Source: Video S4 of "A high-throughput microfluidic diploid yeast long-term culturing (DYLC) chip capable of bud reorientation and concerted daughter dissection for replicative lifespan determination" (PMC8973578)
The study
The authors built a chip with 1100 traps that hold single diploid budding yeast (Saccharomyces cerevisiae, strain BY4743) under constantly flowing medium, to follow mother cells and count the daughters they produce over a lifetime. Diploid cells can form a new bud next to or opposite the previous bud site.

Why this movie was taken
It is part of testing how trapped cells and their buds behave in the flow. Each of the four panels shows one trap, made of two facing pillars (dark outlines) with a wide opening upstream (left) and a narrow, 3 µm wide orifice downstream (right). Medium therefore flows left to right. The paper does not explain the panels; they appear to be four separate examples. Transmitted light, no fluorescent marker; videos were recorded by a camera on the microscope. 151 frames; the printed clock runs from 00:00s to 15:00s, read here as 15 seconds (about 0.1 s per frame). Scale bar 5 µm.

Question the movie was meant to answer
What happens to the mother cell and its buds in each trap over these seconds, and where are the buds relative to the flow?

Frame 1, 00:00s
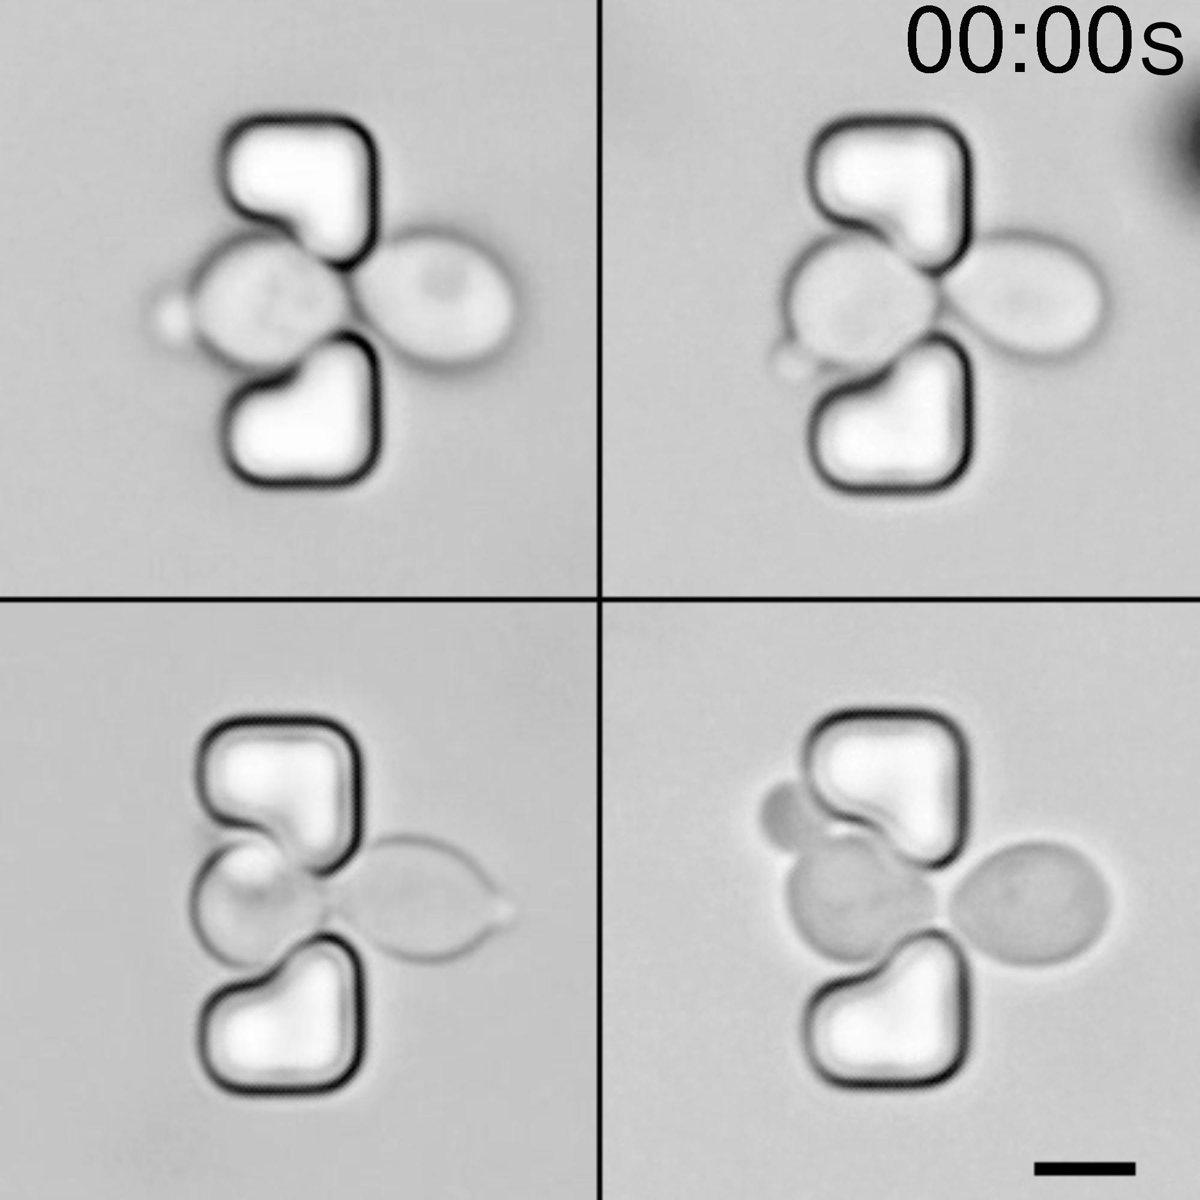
Each trap holds a budding yeast mother against two pillars while medium pushes her toward an orifice narrower than she is. Yeast grow a daughter through a narrow neck. After cytokinesis, a chitin-rich septum still joins the two walls until daughter-made enzymes, including chitinase, digest it. Diploid mothers bud from either pole, so a daughter may grow downstream through the orifice or upstream into the oncoming flow. A bud cycle takes over an hour, so 15 seconds is too short for visible growth and tests mainly mechanics: whether drag on the daughter breaks the remaining wall link, and whether the mother stays seated.

All four mothers are seated, tapering into the orifice, each with a nearly mother-sized daughter just downstream. In three traps the mother also carries a small bud on her upstream side, roughly opposite the large daughter. In the lower-left trap a bright disc about 2.5 µm across lies over the mother beside one pillar; it is probably her new bud too, growing above or below the focal plane. Her daughter seems to bear a tiny bud at its far tip, the pole diploid daughters usually use first (PMC3577668). Because a mother normally starts a new bud only after dividing, these large daughters have probably completed cytokinesis and are held only by septum wall. At lower right a clear gap separates mother and daughter outlines, suggesting a thin or weakened link, though edge halos could exaggerate it.

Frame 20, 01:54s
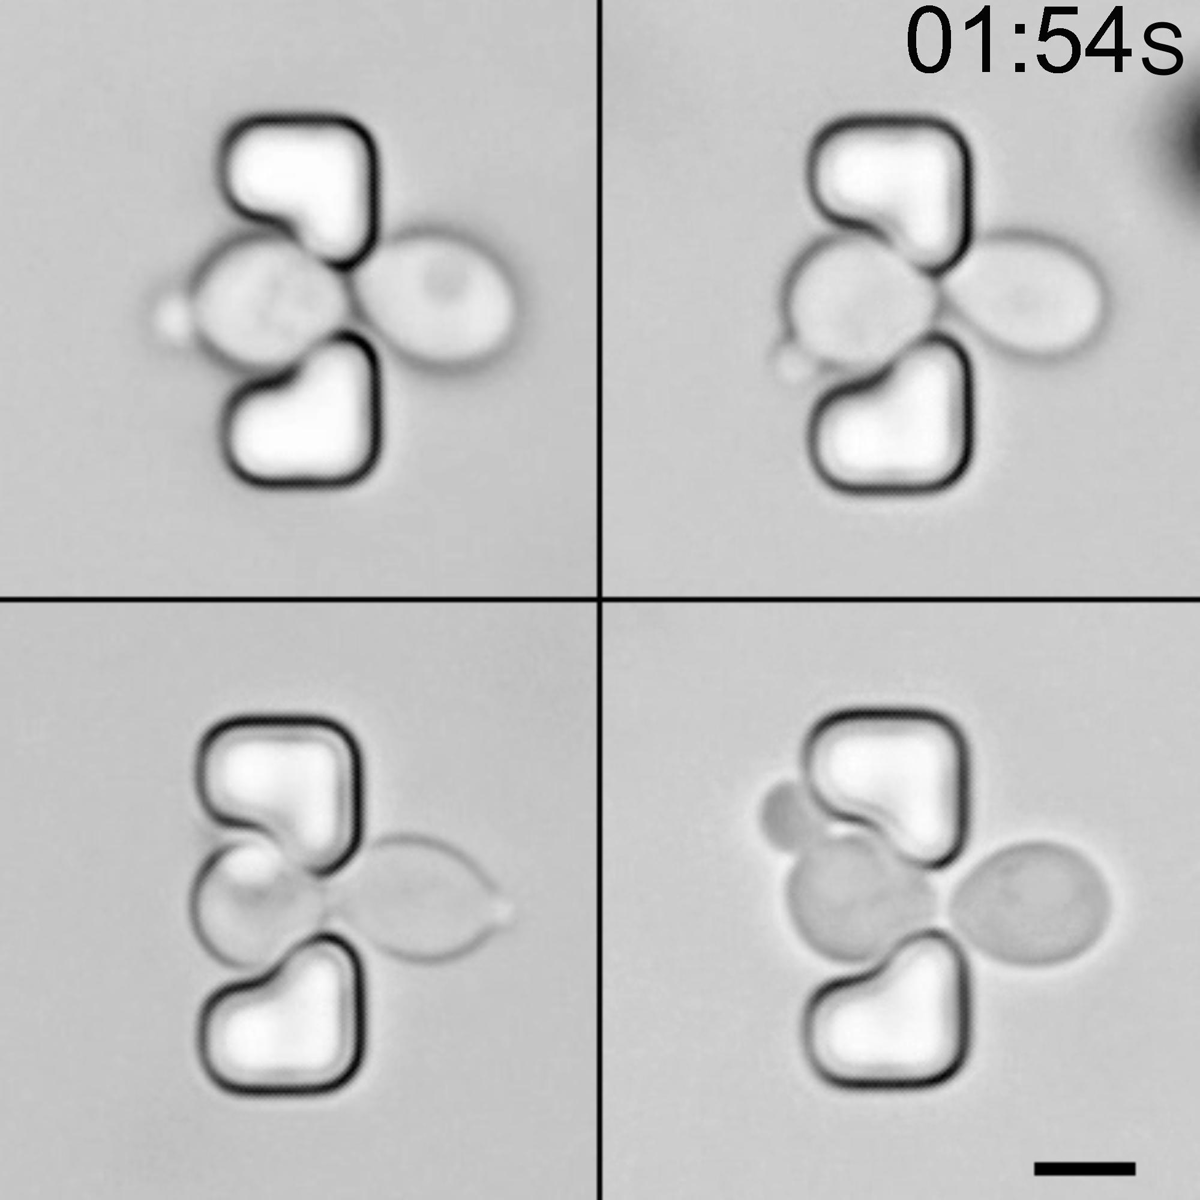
All four mother-daughter links hold under the flow, and no mother slips through her orifice. The large downstream daughters keep their distance and angle to their mothers, moving by no more than about 0.05 µm. That includes the lower-right pair, so something, probably residual septum wall, still tethers that daughter across the apparent gap; an unattached cell in this current should be carried off quickly. The upstream buds also stay at the same sites on their mothers and do not bend or sweep around with the flow, and the bright disc over the lower-left mother stays put as well. This is expected if each bud is still continuous with its mother through a neck stiffened by cell wall and a septin-chitin collar. The large daughters plug or straddle the orifices, so they may also stop the mothers from turning.

No bud, including the tiny one at the lower-left daughter's far tip, enlarges measurably. That is no surprise in the two seconds or so that have passed, so it says nothing about whether the buds are growing.

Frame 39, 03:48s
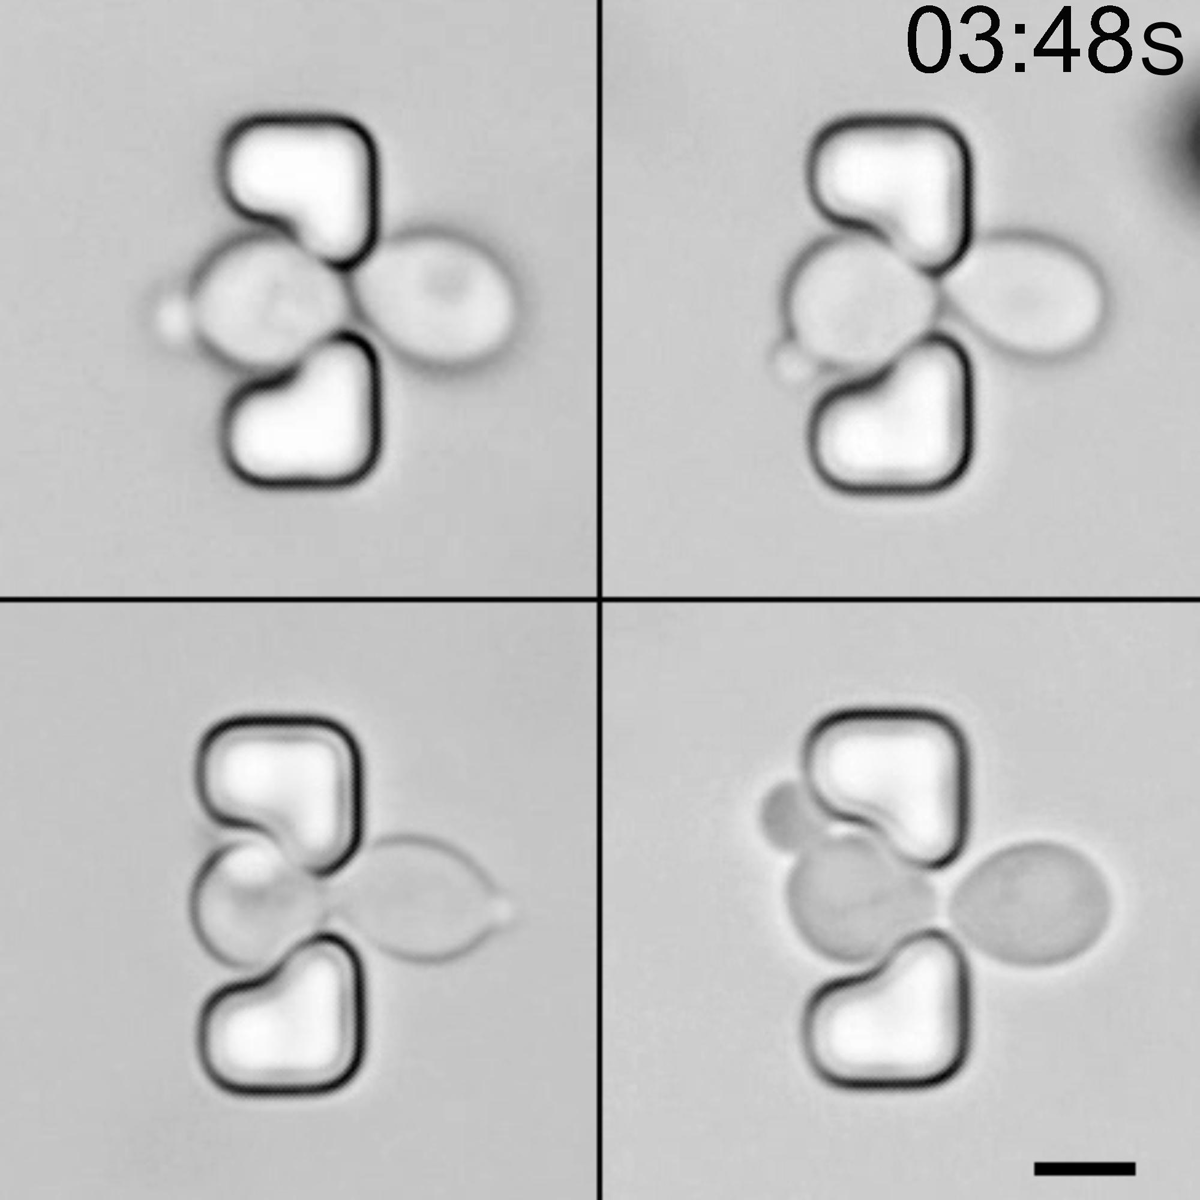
The four mothers remain wedged in their orifices, and every daughter and bud is still attached at the same site and angle, so the flow has broken no link and dislodged no cell. The lower-right daughter's gap has not widened, which argues against a tether that is steadily stretching or peeling. Septum digestion could still be under way there without visible slippage, because residual wall may hold until it fails abruptly.

Inside the upper-left daughter, the dark round body, probably a vacuole or another organelle, differs only slightly in shape and sharpness. That is no more than small organelle movement or focus drift would produce.

This steadiness is a useful baseline: a mother with a large daughter through the orifice and a small bud upstream does not roll at all, even though drag on the upstream bud might be expected to turn her. The daughter probably anchors her like a bolt through the gap. No bud grows measurably, which four seconds would not allow.

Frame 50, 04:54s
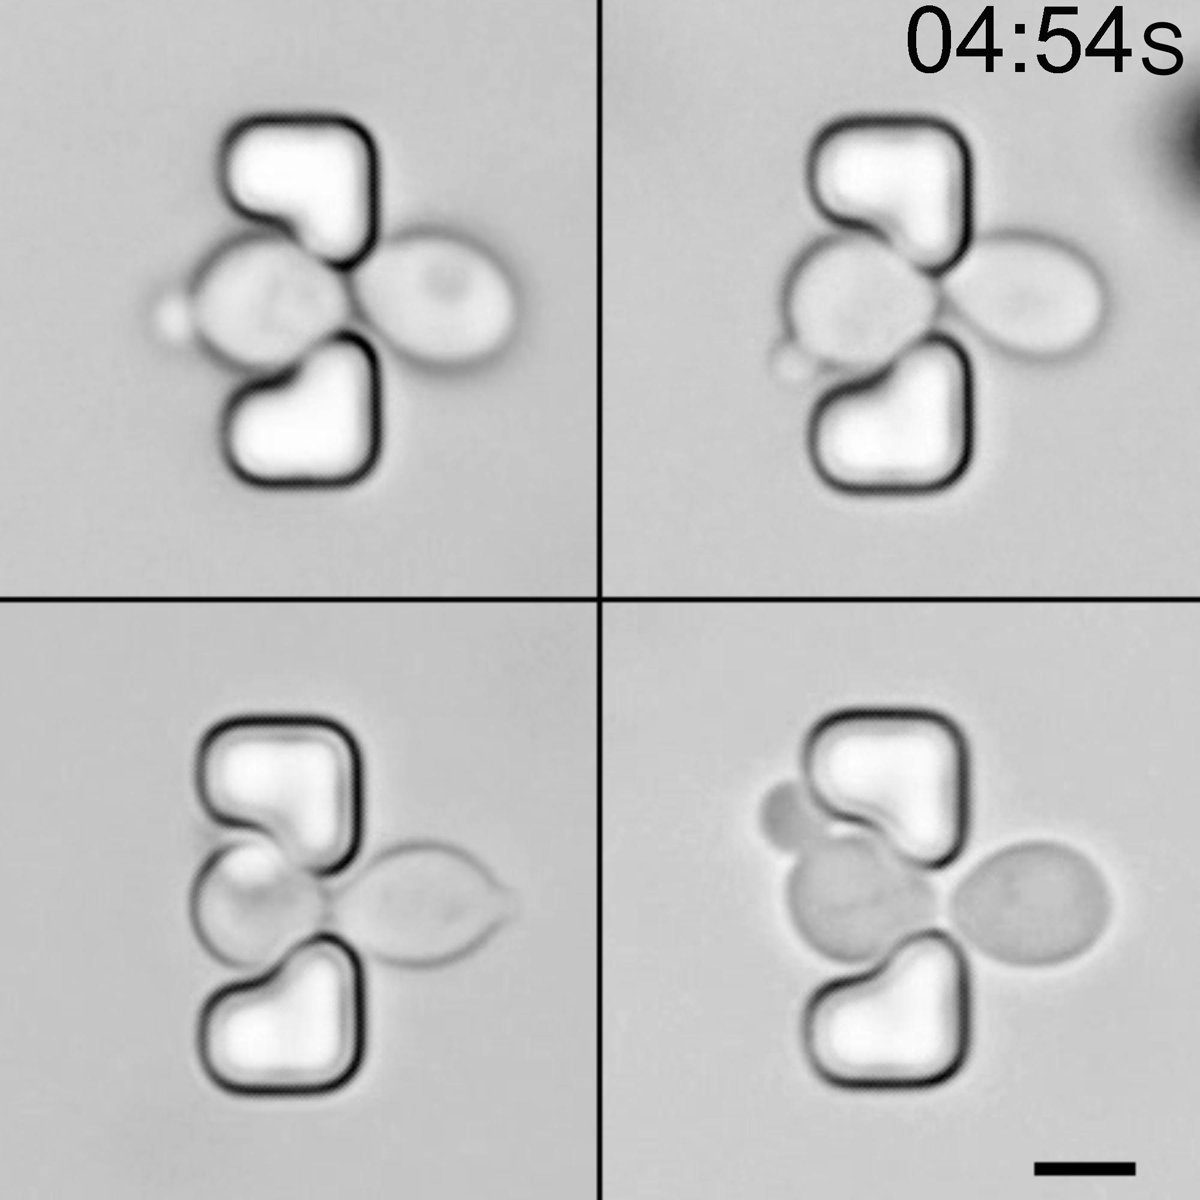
The lower-left daughter abruptly changes her pose while still attached, the only one of the four pairs to move. She held still for nearly the whole interval. Then, between 04:42 and 04:48, a tenth of a second, her body shifts by about 0.2 to 0.3 µm, her long axis swings closer to the flow direction, and her far tip looks dimmer and more pointed; she then keeps the new pose. The pillars, her mother's outline and the bright disc over the mother stay put, so the daughter herself moved.

She probably rolled or tilted about her attachment, carrying the tiny tip bud partly out of focus; its dimming is not evidence that it was lost or shrank. One plausible cause is that part of the remaining septum wall failed, leaving a more flexible hinge, which would fit enzymatic thinning under steady drag. A brief flow disturbance or slipping contact with a pillar could do the same, and nothing here reports the state of the wall.

The other three daughters and their mothers' upstream buds hold their positions, including the lower-right daughter across her apparent gap.

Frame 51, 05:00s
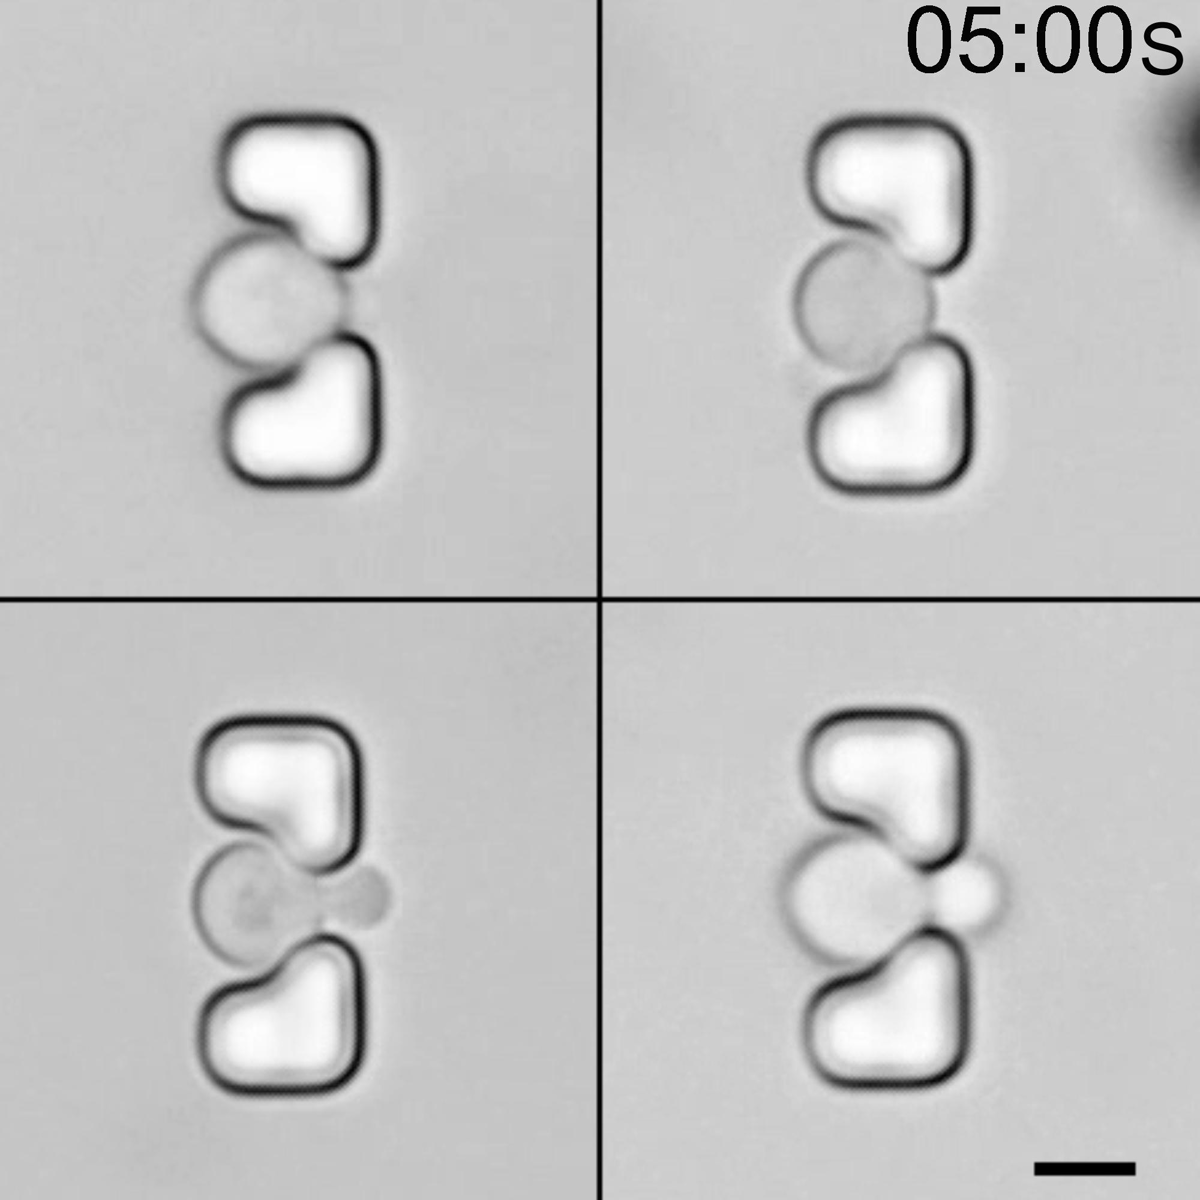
All four large daughters are gone, most likely torn off and carried away by the flow, and the mothers are turning so that their small buds face downstream. The losses fall between two frames, so no departing daughter is seen. Four separate traps would hardly release in the same tenth of a second; the clips were probably lined up at that moment.

Each trap keeps a bud matching the one it had. At lower right the roughly 3 µm upstream bud is replaced by one of about that size through the orifice. At lower left the bright disc over the mother disappears and a similar bud sits downstream. A faint spot now lies beyond the upper-left mother, whose small upstream bud has gone. The upper-right mother seems caught midway: she is round, as if end-on, and a faint out-of-focus smudge remains upstream beside her former bud site. Growth could not move buds like this, but rotation could. In another trap chip, new buds likewise rotated into the orifice once the old daughter had been washed off (PMC8579017).

A daughter through the orifice probably blocked this turn; once she leaves, faster flow there can pull the bud in. Septum digestion may have set the moment of release, but nothing here shows it, and a gap in the recording cannot be fully excluded.

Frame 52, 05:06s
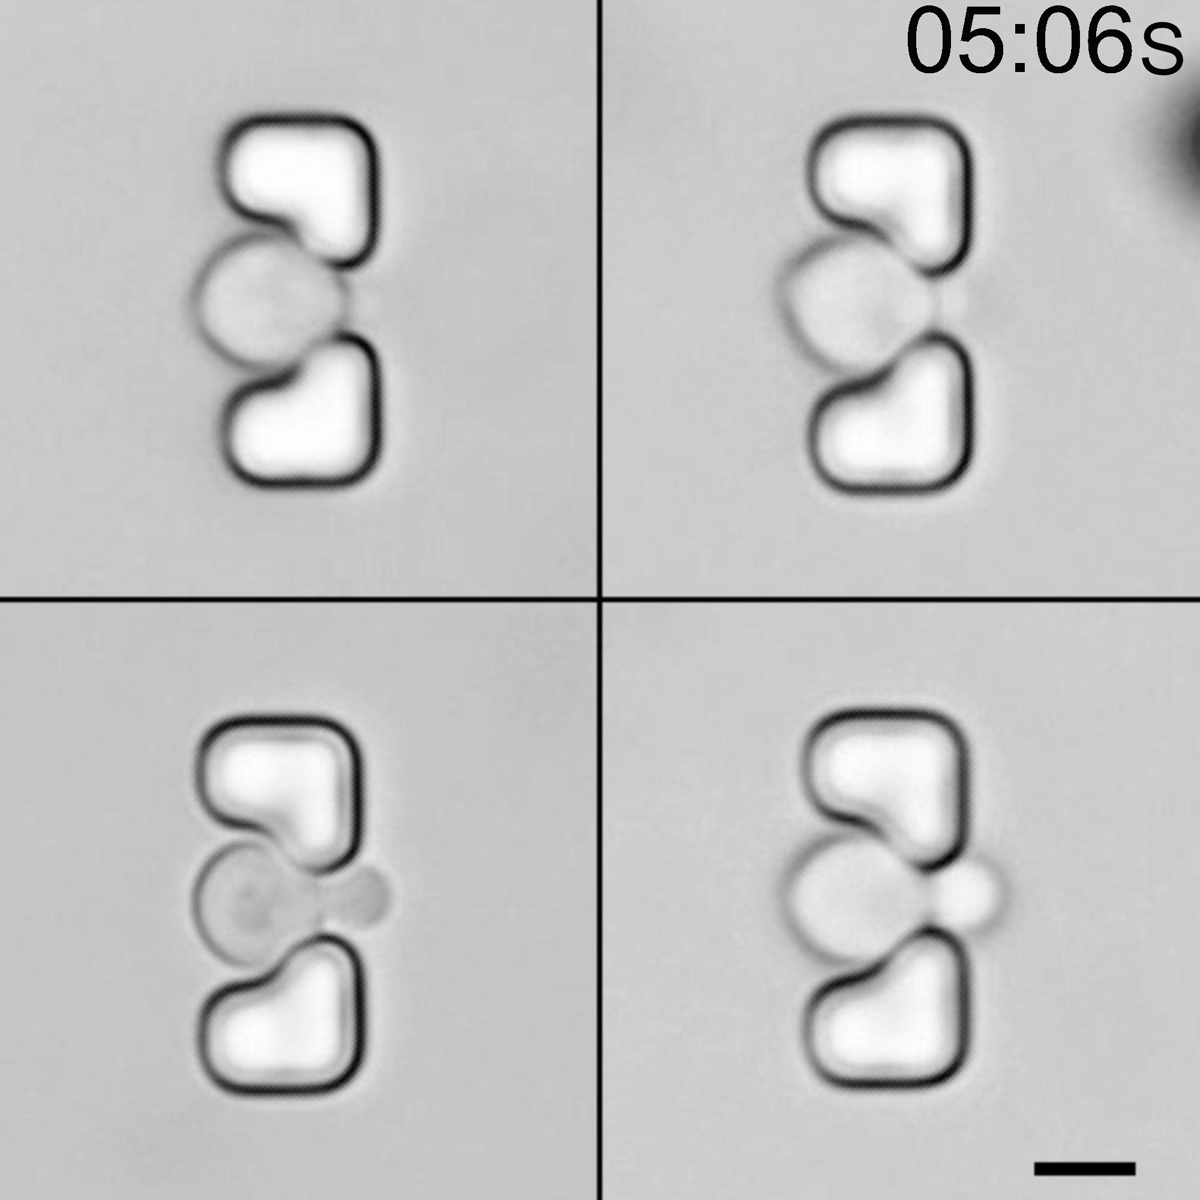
The upper-right mother finishes turning in one frame: she rolls in her seat and her small bud now points through the orifice. Her round outline, about 7 µm across, becomes about 8 µm long and blunt-pointed on the upstream side, while her downstream end tapers into the orifice. The upstream smudge fades and a pale spot the size of her former bud, about 1.5 µm, appears just beyond her tip. Growth cannot do this in a tenth of a second, but an ellipsoidal cell rolling from end-on to side-on would lengthen and bring a pole into view. Her paler interior and softer edge beside unchanged pillars fit a shift in height. The new upstream point is probably the tapered end that held the lost daughter, now carried round to the opposite side.

The order here, daughter gone first and bud swung downstream a frame later, supports release freeing the mother to rotate, rather than the other way round.

The other three cells hold still. Both lower buds stay downstream through the orifice, at the same size and angle, and the upper-left mother's faint downstream spot is unchanged.

